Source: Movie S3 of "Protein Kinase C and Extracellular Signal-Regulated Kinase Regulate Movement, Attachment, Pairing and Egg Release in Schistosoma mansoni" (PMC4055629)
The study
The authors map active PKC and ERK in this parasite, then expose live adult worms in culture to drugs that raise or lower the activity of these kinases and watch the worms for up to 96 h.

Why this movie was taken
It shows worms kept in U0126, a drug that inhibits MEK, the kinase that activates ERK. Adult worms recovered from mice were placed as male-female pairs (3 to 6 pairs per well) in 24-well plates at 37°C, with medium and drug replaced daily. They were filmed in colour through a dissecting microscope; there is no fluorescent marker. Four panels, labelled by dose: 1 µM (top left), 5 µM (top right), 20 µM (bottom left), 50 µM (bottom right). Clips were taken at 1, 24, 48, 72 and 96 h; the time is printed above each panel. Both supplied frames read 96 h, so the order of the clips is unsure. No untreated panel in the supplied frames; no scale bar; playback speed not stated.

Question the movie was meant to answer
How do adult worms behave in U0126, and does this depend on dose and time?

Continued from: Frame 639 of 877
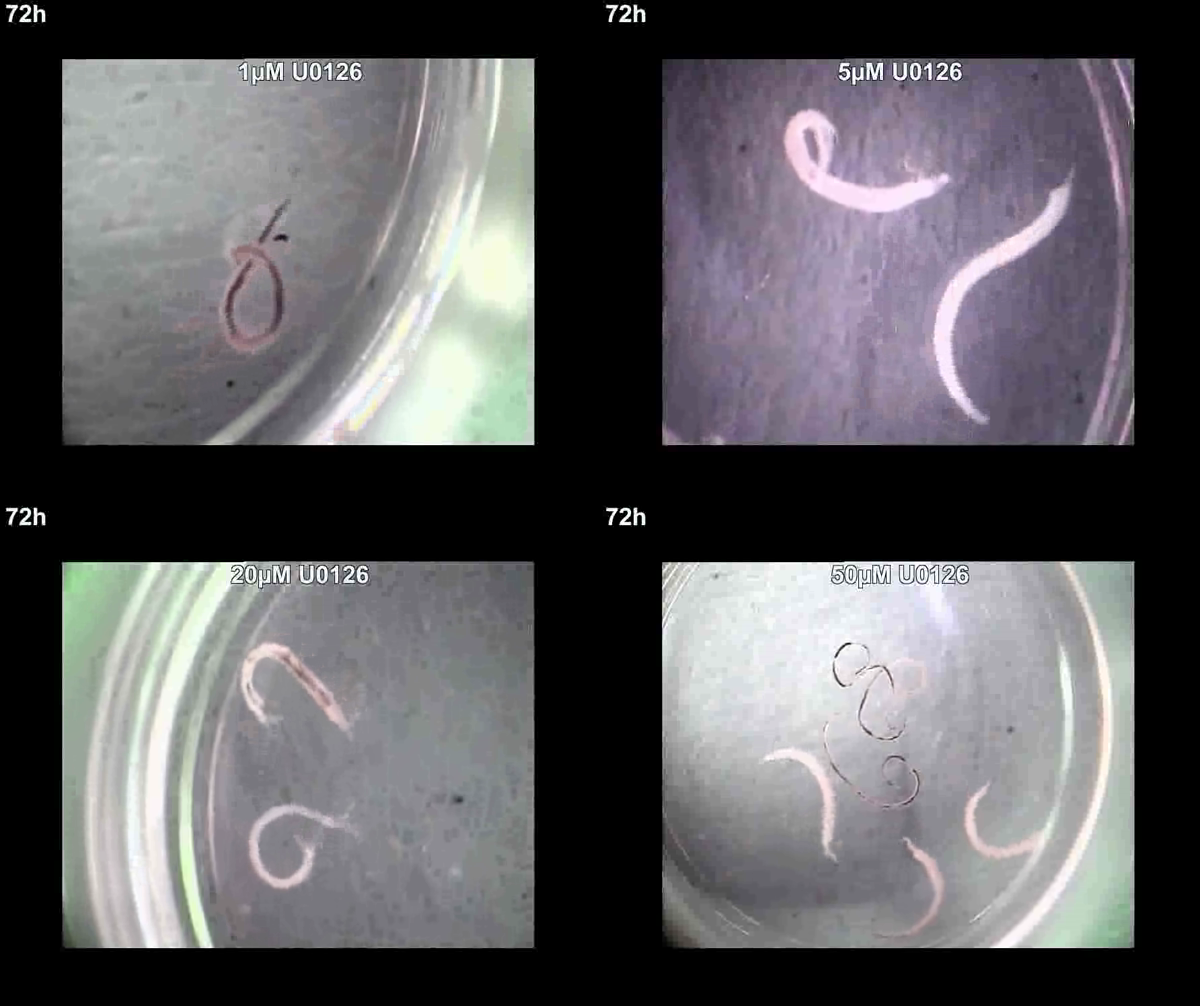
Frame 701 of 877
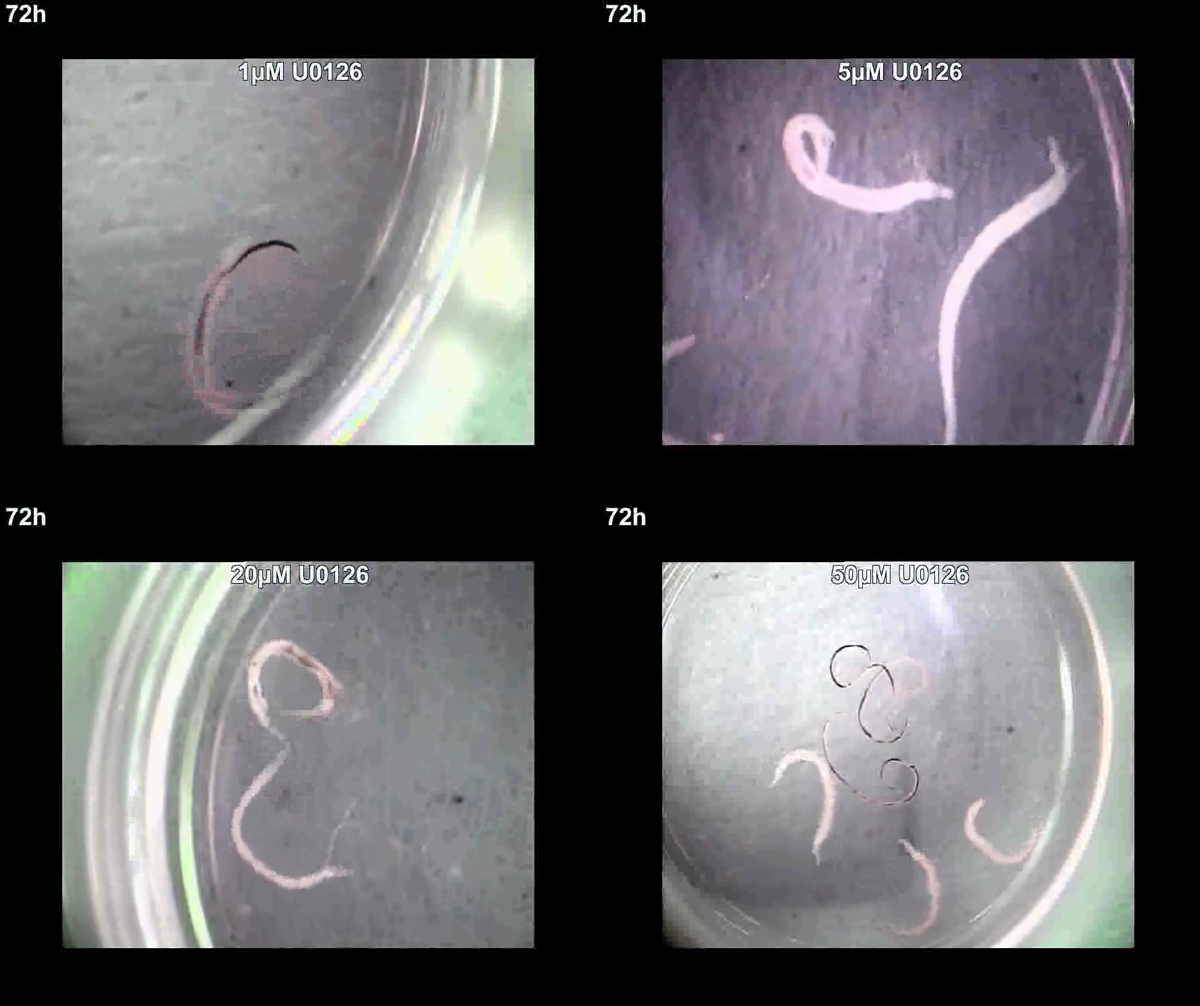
At 72 h, the probable females at 50 µM remain the least mobile worms in their well: their loops keep their places and only ends and small arcs shift, while all three males cycle their body-wall muscle. One male hooks his free end, relaxes and hooks it again; another tightens and reopens his curve; the third throws one end sideways and brings it back. None takes hold of a female. The females' low mobility now spans two intervals, so it is more than a brief pause, but it is slow movement rather than paralysis. Weak neuromuscular drive could cause it, and separated females might also be quiet without a drug effect.

At 1 µM, the couple lengthens, folds narrow, then quickly opens into a long arc. The female's dark free end stays nearly in place while the male's body moves, yet they remain joined. At 5 µM, the male near the well wall straightens and elongates, probably by circular-muscle contraction, while his forked front bends and probes. His coiled neighbour hardly moves, so low mobility is not exclusive to females or the top dose. At 20 µM, the worm with the thin pale strand abruptly opens its ring, the strand still beside its end, then reaches the other worm as that one curls; this contact is not visible pairing.

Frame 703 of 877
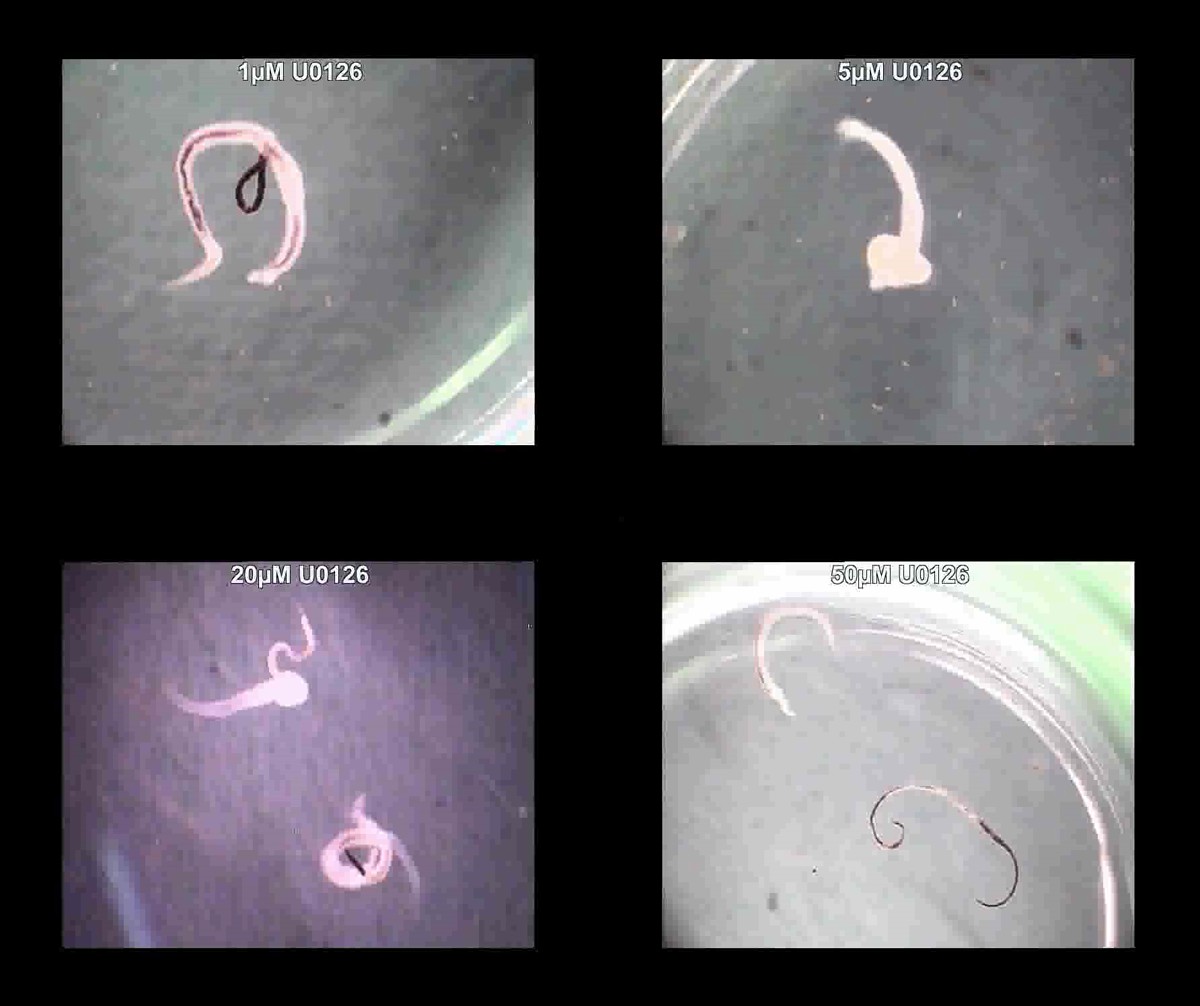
After what is probably 96 h in U0126, the 1 µM male still grips his mate, whereas the male and female in view at 50 µM are apart. The clock is blank, but the postures match the opening 96 h image. This is another cut, so nothing here is movement.

At 1 µM, dark material runs along the arched male, and the female's pigment-filled body bulges from his canal as a narrow closed loop. She therefore seems held on both sides of a gap, a partial slip rather than separation. At 20 µM, a tightly coiled worm encloses a short dark length, probably a held female, while a pale worm knots around itself. The 5 µM male bunches one end into a compact knot with no female visible, perhaps by strong longitudinal-muscle contraction.

At 50 µM, the arched male lies well clear of a slender female with one end spiralled. They need not be former mates, but each is unpaired. Unpaired worms thus recur at this dose, though with so few worms ERK dependence stays unproven, and motility cannot be judged yet.

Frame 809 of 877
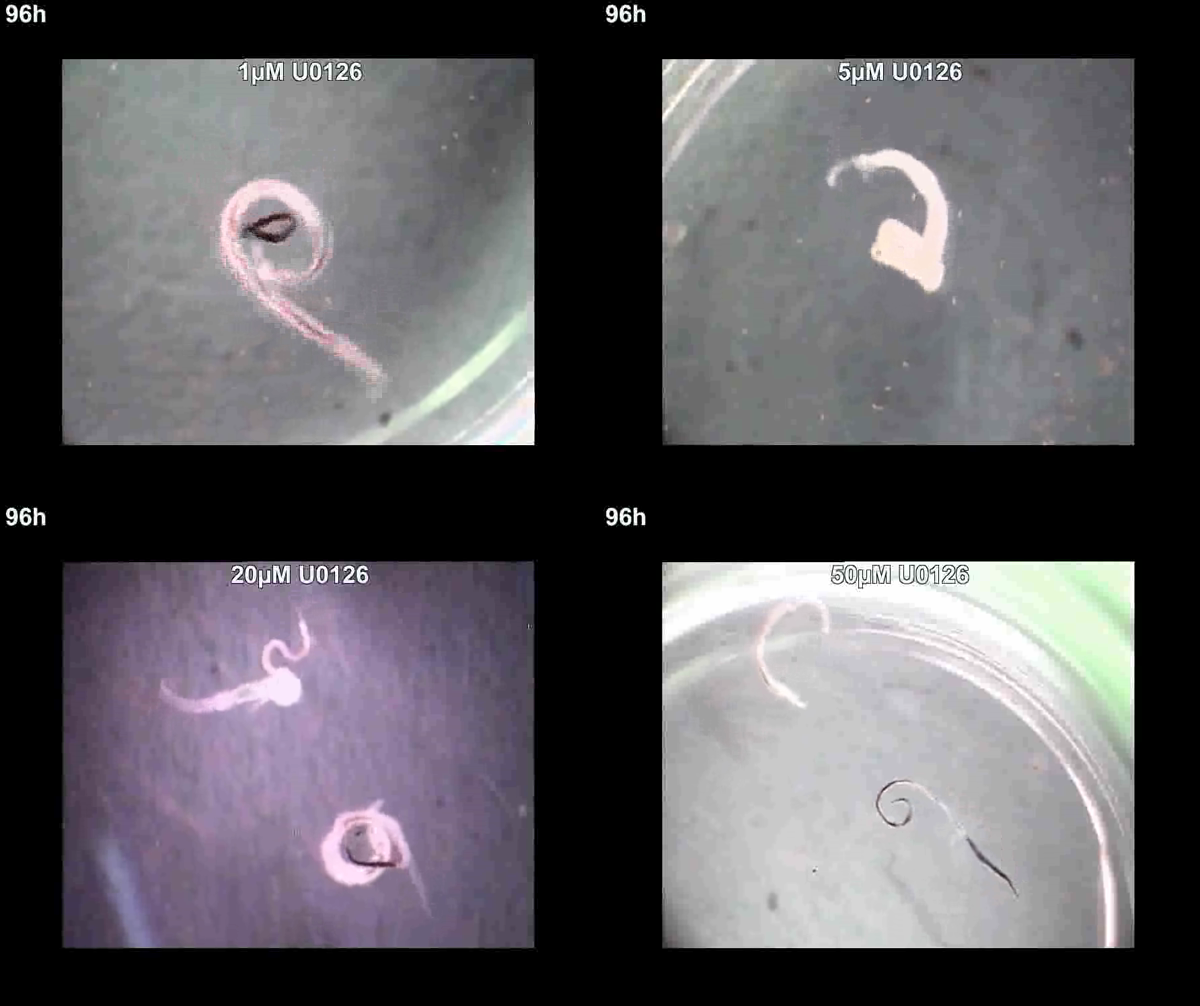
After 96 h, now confirmed by the clock, worms at every dose can still move some part of the body, and the 1 µM male moves most while keeping his mate. He brings his two ends together, crosses them and closes into a ring, then stretches one end toward the well wall. The female's dark loop travels with him without pulling free, so his canal probably grips her on both sides of the gap.

At 5 µM, the male throws his knotted end out as an arm and pulls it back into the knot, while his free end hooks and draws out thin, arguing against fixed contracture. At 20 µM, the upper worm's knot stays tight but its free half bends to one side and back, and the coiled couple turns slightly, exposing more of the dark length.

At 50 µM, the male narrows his hook and partly reopens it. The female stays almost still, then abruptly shortens her dark end, flips its hook to the other side and straightens it, probably using longitudinal muscle. Her stillness was a pause, not paralysis; that makes resting more plausible for the slow females at 72 h too, although she cannot be matched to any of them. The partners remain apart, again separating pairing loss from paralysis.

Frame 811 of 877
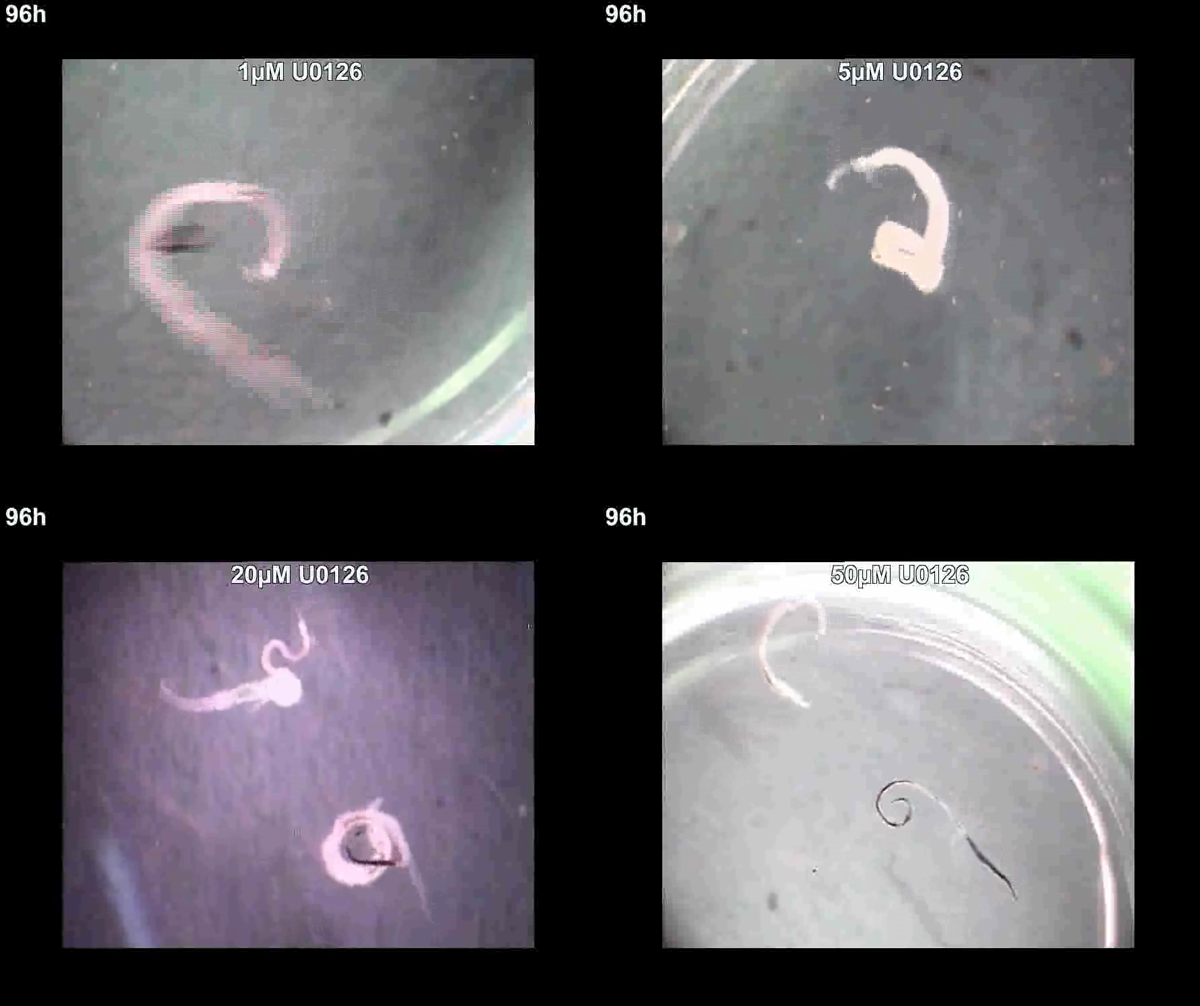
At 1 µM, the male abruptly flicks his ring open at 96 h and still carries his mate. His inner end, which lay against his own flank, comes free, and his midbody swings away from the well wall. The female's dark loop is dragged with that part of him and stays joined, so his canal keeps its hold through a sudden whole-body movement. Release of the muscle on the inner side of the bend, with contraction on the opposite side, could open the ring this way. The smear along his moving body fits a real fast sweep, not a jump between clips, and it hides any change in the length or width of his other end. A single flick should still not be used to rank vigour between doses.

The other wells change little: a narrow gap appears in the 5 µM male's knot, and the 50 µM male remains apart from the nearly still female. Such a short interval says nothing about lost motility.

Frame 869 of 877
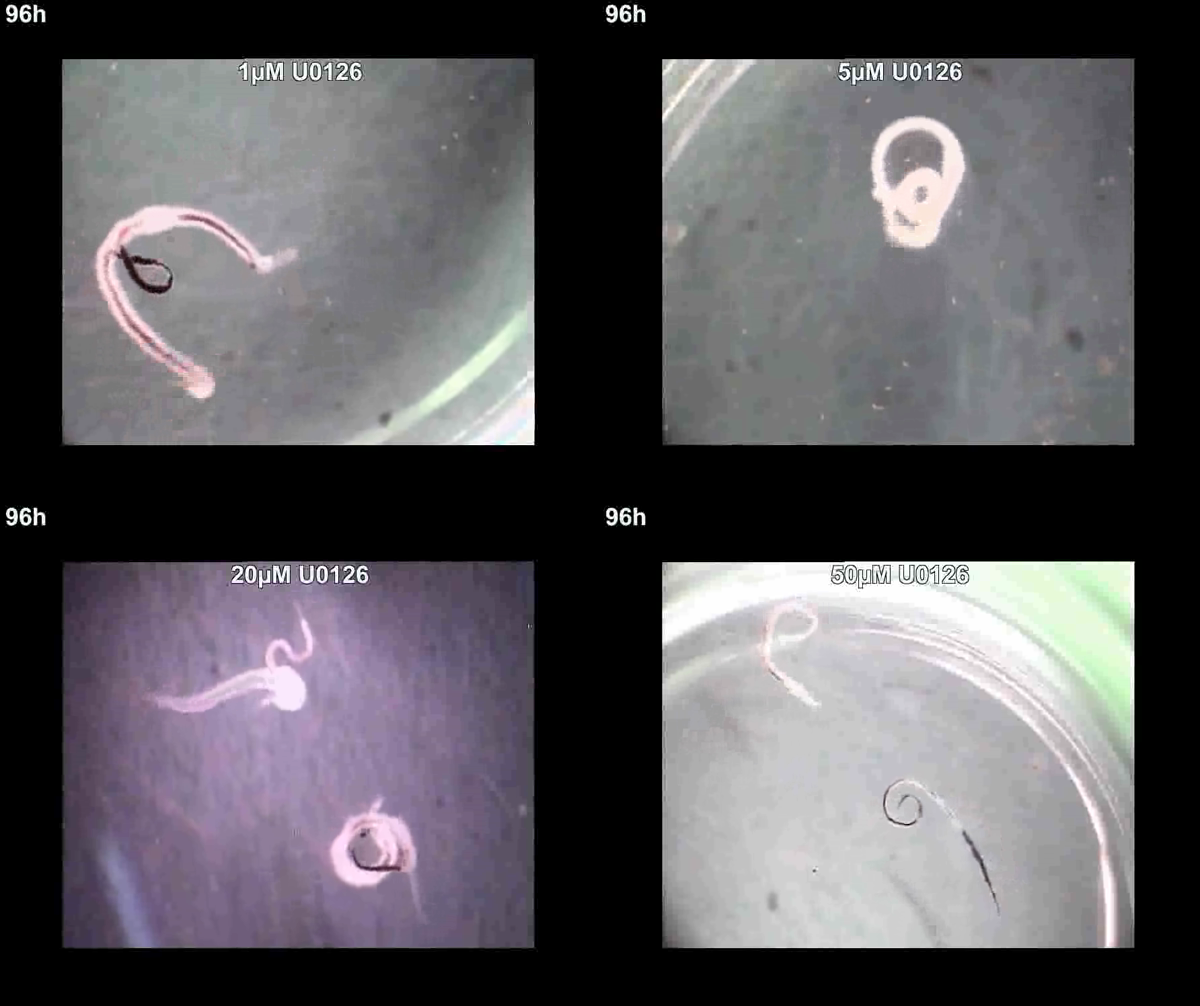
At 96 h in 1 µM, the male completes his fast unwinding into a wide, open arch, swept well clear of the well wall, and his canal keeps the female throughout. He then alternately shortens and lengthens his rear end: it draws in to a blunt tip, reaches out, swings away as a long taper, and quickly retracts to a knob. Circular muscle probably squeezes it longer and longitudinal muscle pulls it back. Dark female body now shows clearly inside him on both sides of her exposed loop, which changes shape but stays joined, strengthening the partial-slip reading. His opposite end, probably the front, stays nearly in place behind a bright spot while its small translucent tip redirects, so the ventral sucker may anchor it.

At 5 µM, the male steadily curls his free end onto the knot, which winds into a spiral. At 20 µM, the upper worm lengthens one end slightly. At 50 µM, the male closes his hook into a loop, and the female hooks, then straightens, her dark end. They move without rejoining, but two such worms cannot show that ERK inhibition parted them.

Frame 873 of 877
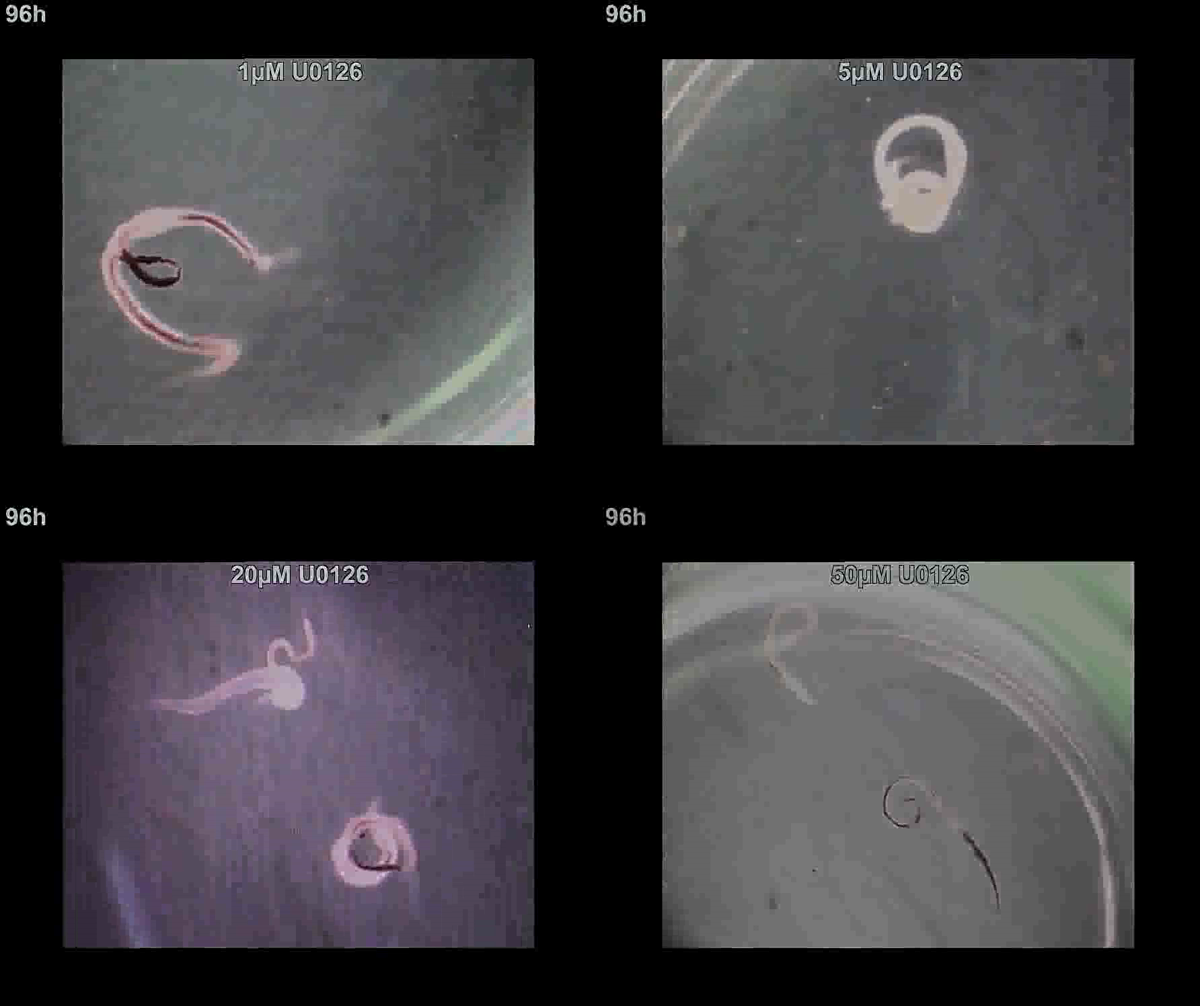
At 96 h in 1 µM, the male's body-wall muscle still bends him quickly while he keeps his mate. The end that had drawn back to a knob swings inward, and its tip folds back into a hook, probably because longitudinal muscle shortens more on the inner side of the bend. His opposite end hardly moves, again consistent with anchorage. The female's exposed loop flattens but stays joined, with dark body still visible inside him on both sides, so the canal's hold survives another bend.

At 5 µM, the male pulls his knot up into his wider arch, closing the gap below it, and the spiral's central opening narrows to a slit, continuing the active coiling. The 20 µM worms change little.

At 50 µM, the partners remain apart with no clear movement; the clip is fading out, so their paler outlines do not indicate tissue change. This brief stillness does not override the bending seen earlier, and the cause of separation remains unproven.

